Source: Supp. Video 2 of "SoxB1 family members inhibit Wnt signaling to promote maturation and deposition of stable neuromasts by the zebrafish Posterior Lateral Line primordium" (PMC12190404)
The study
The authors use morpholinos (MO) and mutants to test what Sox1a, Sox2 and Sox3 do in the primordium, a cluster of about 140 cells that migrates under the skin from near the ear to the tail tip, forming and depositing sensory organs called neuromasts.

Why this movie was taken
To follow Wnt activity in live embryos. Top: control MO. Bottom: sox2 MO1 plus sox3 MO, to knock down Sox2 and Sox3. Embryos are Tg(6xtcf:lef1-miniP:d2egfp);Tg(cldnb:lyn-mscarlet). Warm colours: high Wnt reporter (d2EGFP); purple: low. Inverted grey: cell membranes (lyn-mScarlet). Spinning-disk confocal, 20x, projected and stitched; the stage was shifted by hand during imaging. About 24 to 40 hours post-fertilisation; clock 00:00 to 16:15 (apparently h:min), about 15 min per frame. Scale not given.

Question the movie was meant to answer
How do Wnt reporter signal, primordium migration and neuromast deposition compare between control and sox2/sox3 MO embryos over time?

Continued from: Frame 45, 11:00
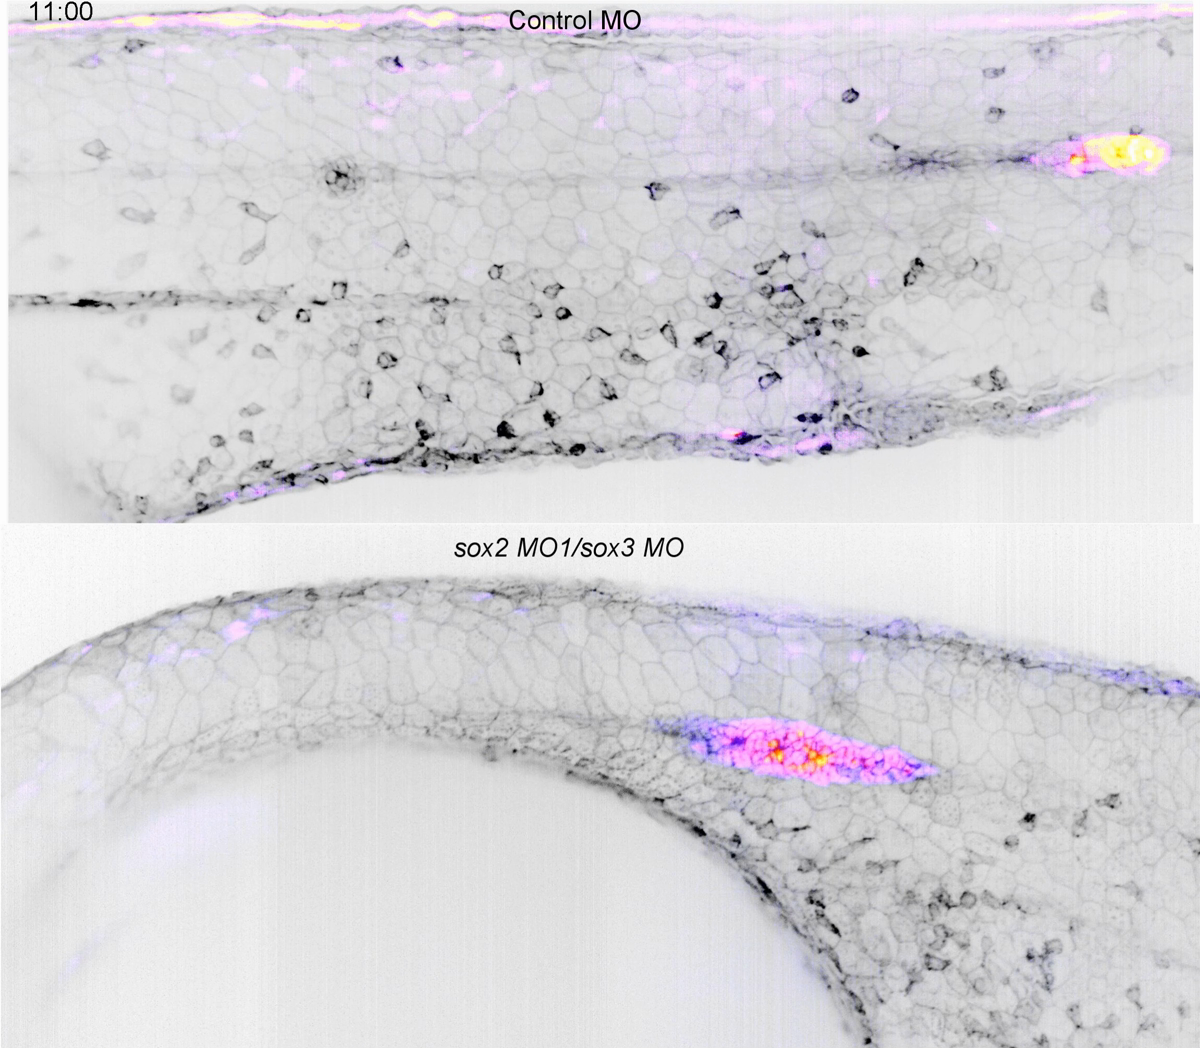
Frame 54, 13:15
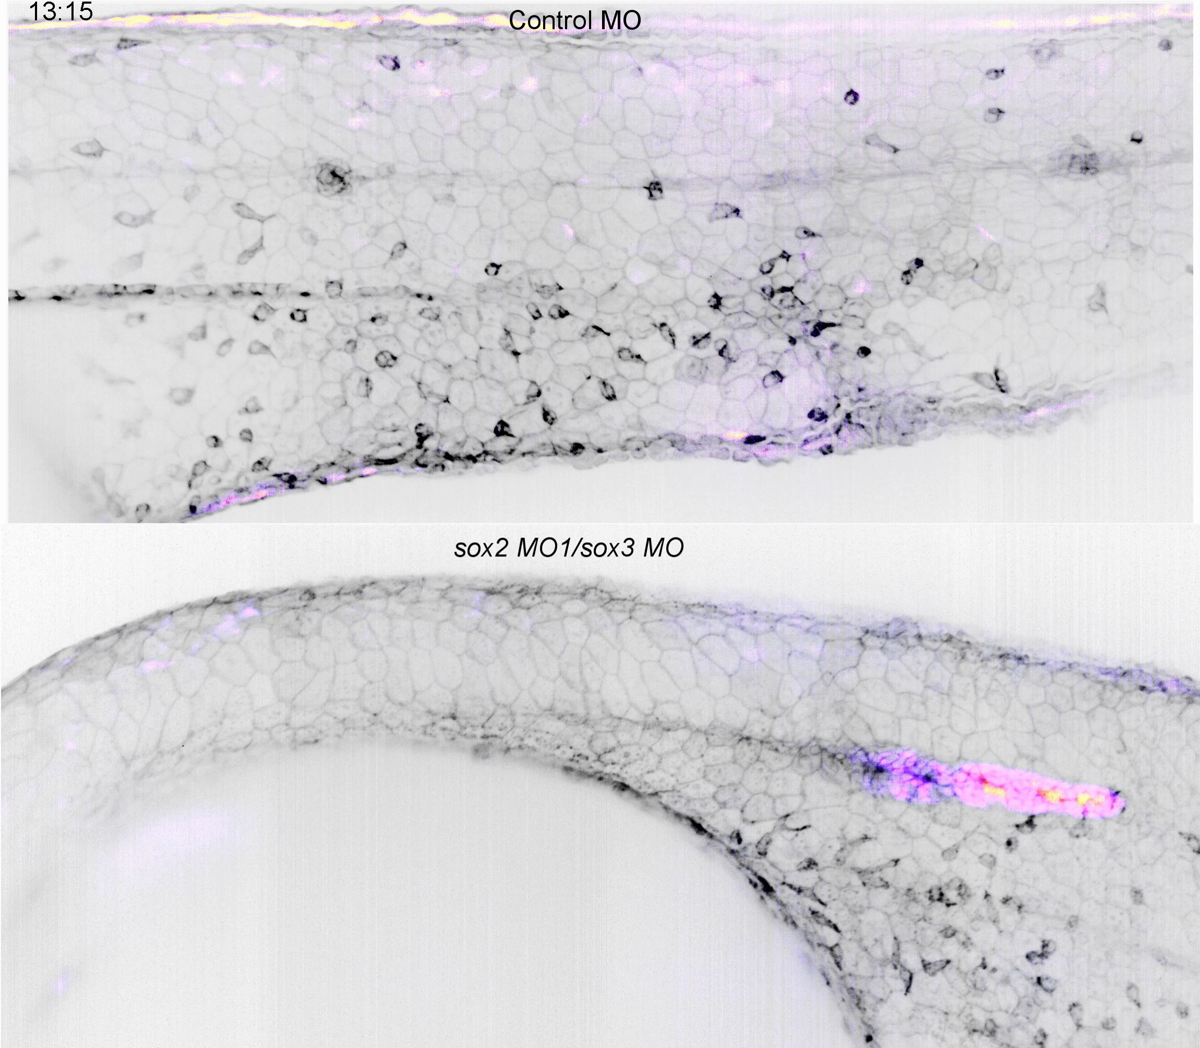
The sox2/sox3 MO primordium is acquiring a more control-like organisation. Around 11:30–12:00 it sends out another thin, reporter-poor point, but reporter-bearing cells then fill it, and by 13:00 the strongest Wnt reporter lies in the front half, nearly to a blunt tip. Forward cell movement carrying d2EGFP could explain this, as could recovering Wnt activity at the front. Its rear has lost much of its reporter, and membranes there now converge on two distinct foci, one behind the other, behind a slight waist: two rosettes in series. The rear focus covers about two-thirds of the tip's distance while the point extends, then keeps pace after about 12:15, so no organ is being deposited yet. The front-low pattern I stressed earlier is therefore not permanent; the new state resembles the control many hours earlier, strengthening the case for delay or fading knockdown.

The control body moves tailward out of view by about 12:30, so its Wnt pattern can no longer be compared. Its third organ creeps on, slows to a near stop by about 13:00 and rounds up without reporter, nearing deposition, while the second stays parked.

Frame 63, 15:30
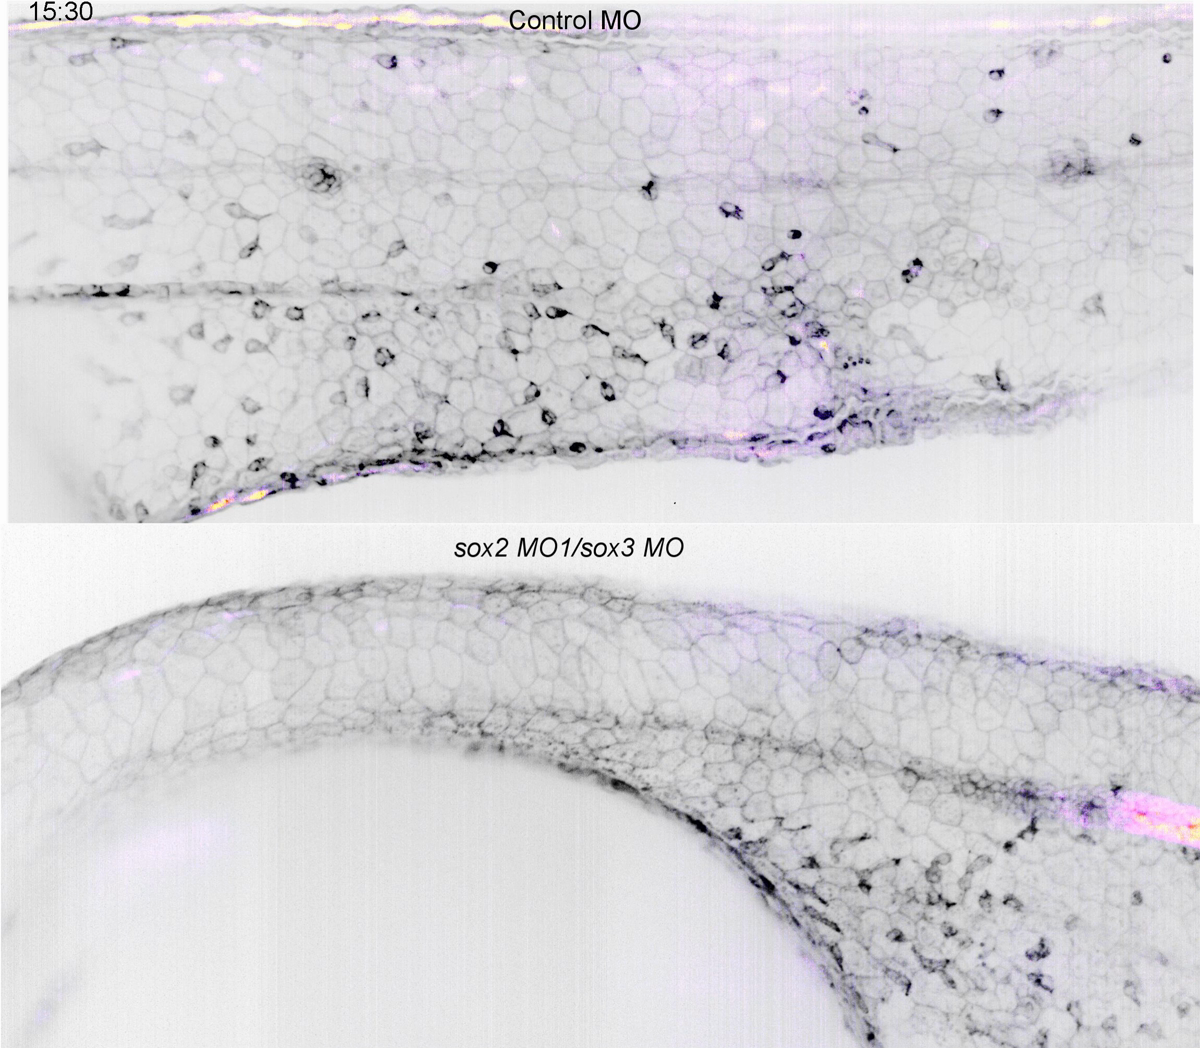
The sox2/sox3 MO primordium is maturing two rosettes in series while they still travel with its body. The rear one tightens to a star-like focus by 13:45, when reporter around it has almost gone; the one ahead keeps a faint reporter patch that fades by 15:30. Wnt activity therefore probably fell from the rear forward, the same order as in the control. Measured against stationary skin cells, both foci cover nearly the same distance as the back of the strong-reporter zone, so neither organ is being left behind yet. Only the rearmost cells lag: after about 14:00 they nearly stop and draw out into a thin strand, perhaps interneuromast cells. By 15:30 the foci look less sharp, but the image also becomes grainier there, so this need not mean they are loosening. The front stays reporter-rich until the tip leaves view at about 14:45, consistent with delay or partial recovery.

In the control, the second and third organs keep a constant spacing and remain reporter-free. The third has therefore stopped, completing its deposition, with a faint strand of probable interneuromast cells between them.

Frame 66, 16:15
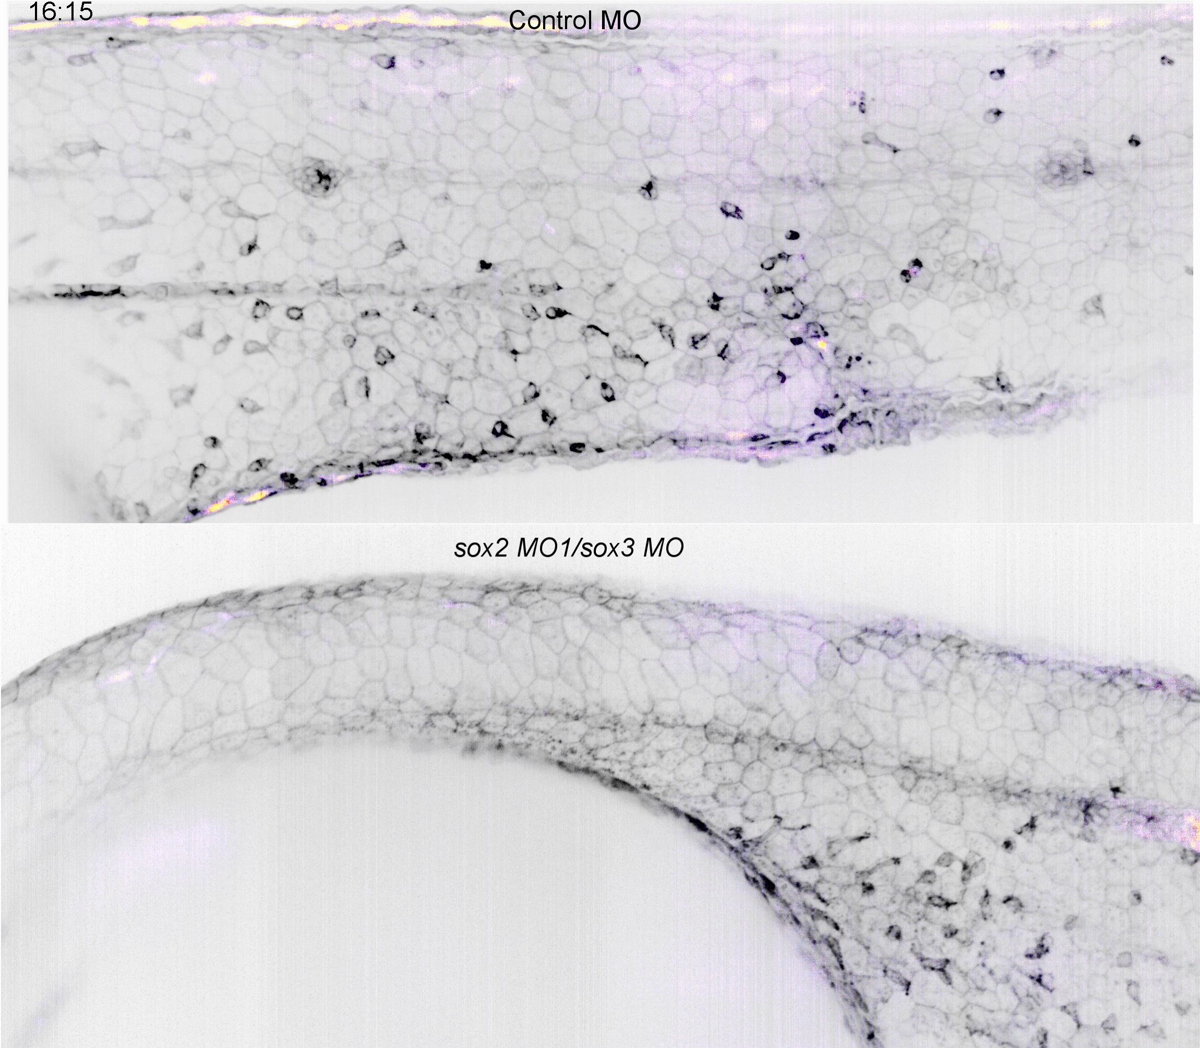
The sox2/sox3 MO primordium carries its two rosettes onward as its body migrates out of view. The rear organ shows a compact, star-like membrane focus, fitting apical constriction. It is the same organ that was tight at 13:45, back in clearer view rather than newly assembled. Measured against stationary skin cells, both foci again cover nearly the distance travelled by the back of the strong Wnt-reporter zone, so neither organ is deposited. Reporter around and behind the rear focus is nearly gone, a weakly reporting stretch surrounds the second, and the trailing cells thin into a faint strand.

The control's two visible neuromasts stay parked, rounded and reporter-free. The movie thus ends with organs deposited in the control and two formed but undeposited rosettes in the knockdown: early Wnt patterning, migration and organ formation were disturbed, then partly recovered. Delay, fading knockdown or residual SoxB1 activity could explain this, and one embryo per condition cannot separate them.

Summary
The posterior lateral line primordium moves as one tissue while its trailing cells become sensory organs. From other work, Wnt maintains the front progenitors, Fgf builds rosettes behind them, and a self-made Cxcl12a gradient guides the cluster (PMC12190344).

The control kept strong Wnt reporter through its front and centre. Its first rosette was lagging by 01:30–02:15, the second was clear by 04:45, the third by 07:00 and a fourth was forming by 10:30. Each of the first three lost reporter, lagged and stretched a strand behind the body. The second had parked by about 09:15 and the third by about 13:15. The body left view at about 12:30.

The sox2/sox3 MO primordium began thin, with patchy reporter. It made little progress until about 04:15, with its front becoming reporter-low from 02:15. Tiny foci that the authors' close-up circles in its rear (02:00–06:15) left no organ. It then advanced in bouts, most cohesively at 09:00–10:15. Two lasting rosettes began at its rear by 10:45. By 13:00 its front half carried the strongest reporter; by 13:45 the rear rosette was tight and reporter-free. Both were still travelling with the body at 16:15. The early defects therefore partly recovered.

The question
The movie answers partly. Compared with the control, the knockdown lacked the strong front reporter domain (00:00–11:00), migrated later and unevenly (01:30, 03:45, 06:00), formed lasting rosettes about ten hours or more after the control's first (already present at 00:00), and deposited none in view, whereas the control had two parked in view at 16:15. The reporter pattern and migration partly recovered by 13:00.

The knockdown also looks dimmer here, but in the authors' close-up of the same embryos, displayed differently, the two primordia look similarly bright from about 05:00. The front-to-rear pattern is safer than brightness. The movie cannot show whether Sox2 and Sox3 control Wnt directly. There is one embryo per condition, the stage and depth shifted, d2EGFP lags, and the control leaves view at about 12:30. General delay, morpholino toxicity and fading knockdown remain possible.

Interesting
1. The knockdown may fail to keep its first rosettes rather than only start late: tiny early foci disappear, and lasting ones appear only after the cluster has become compact (10:45). From other work, tension along the primordium opposes rosettes (PMC12190344), so its early stretching could pull them apart. A different knockdown embryo in the companion membrane movie parks an organ only by about 15:00, beyond the yolk ball. Fairly sure of the late rosettes, unsure that the early foci were true rosettes. Test: image an apical constriction marker in morphants and mutants, and relieve the stretch.

2. The knockdown nearly matched control tip speed (09:00–10:15) while its tip was reporter-low. High Wnt at the very front may not be needed for fast movement, although followers could be pushing. Fairly sure of the pattern, unsure of the cause. Test: mosaic Wnt inhibition in leaders, with a Cxcr4b/Cxcl12a signalling sensor.

3. Control rosettes crept for hours after separating (first, 02:15–05:45; third, after 10:30). The strand may pull them until adhesion holds, or they may still crawl. Sure of the creep, unsure of its cause. Test: laser-cut the strand and look for recoil or immediate stopping.

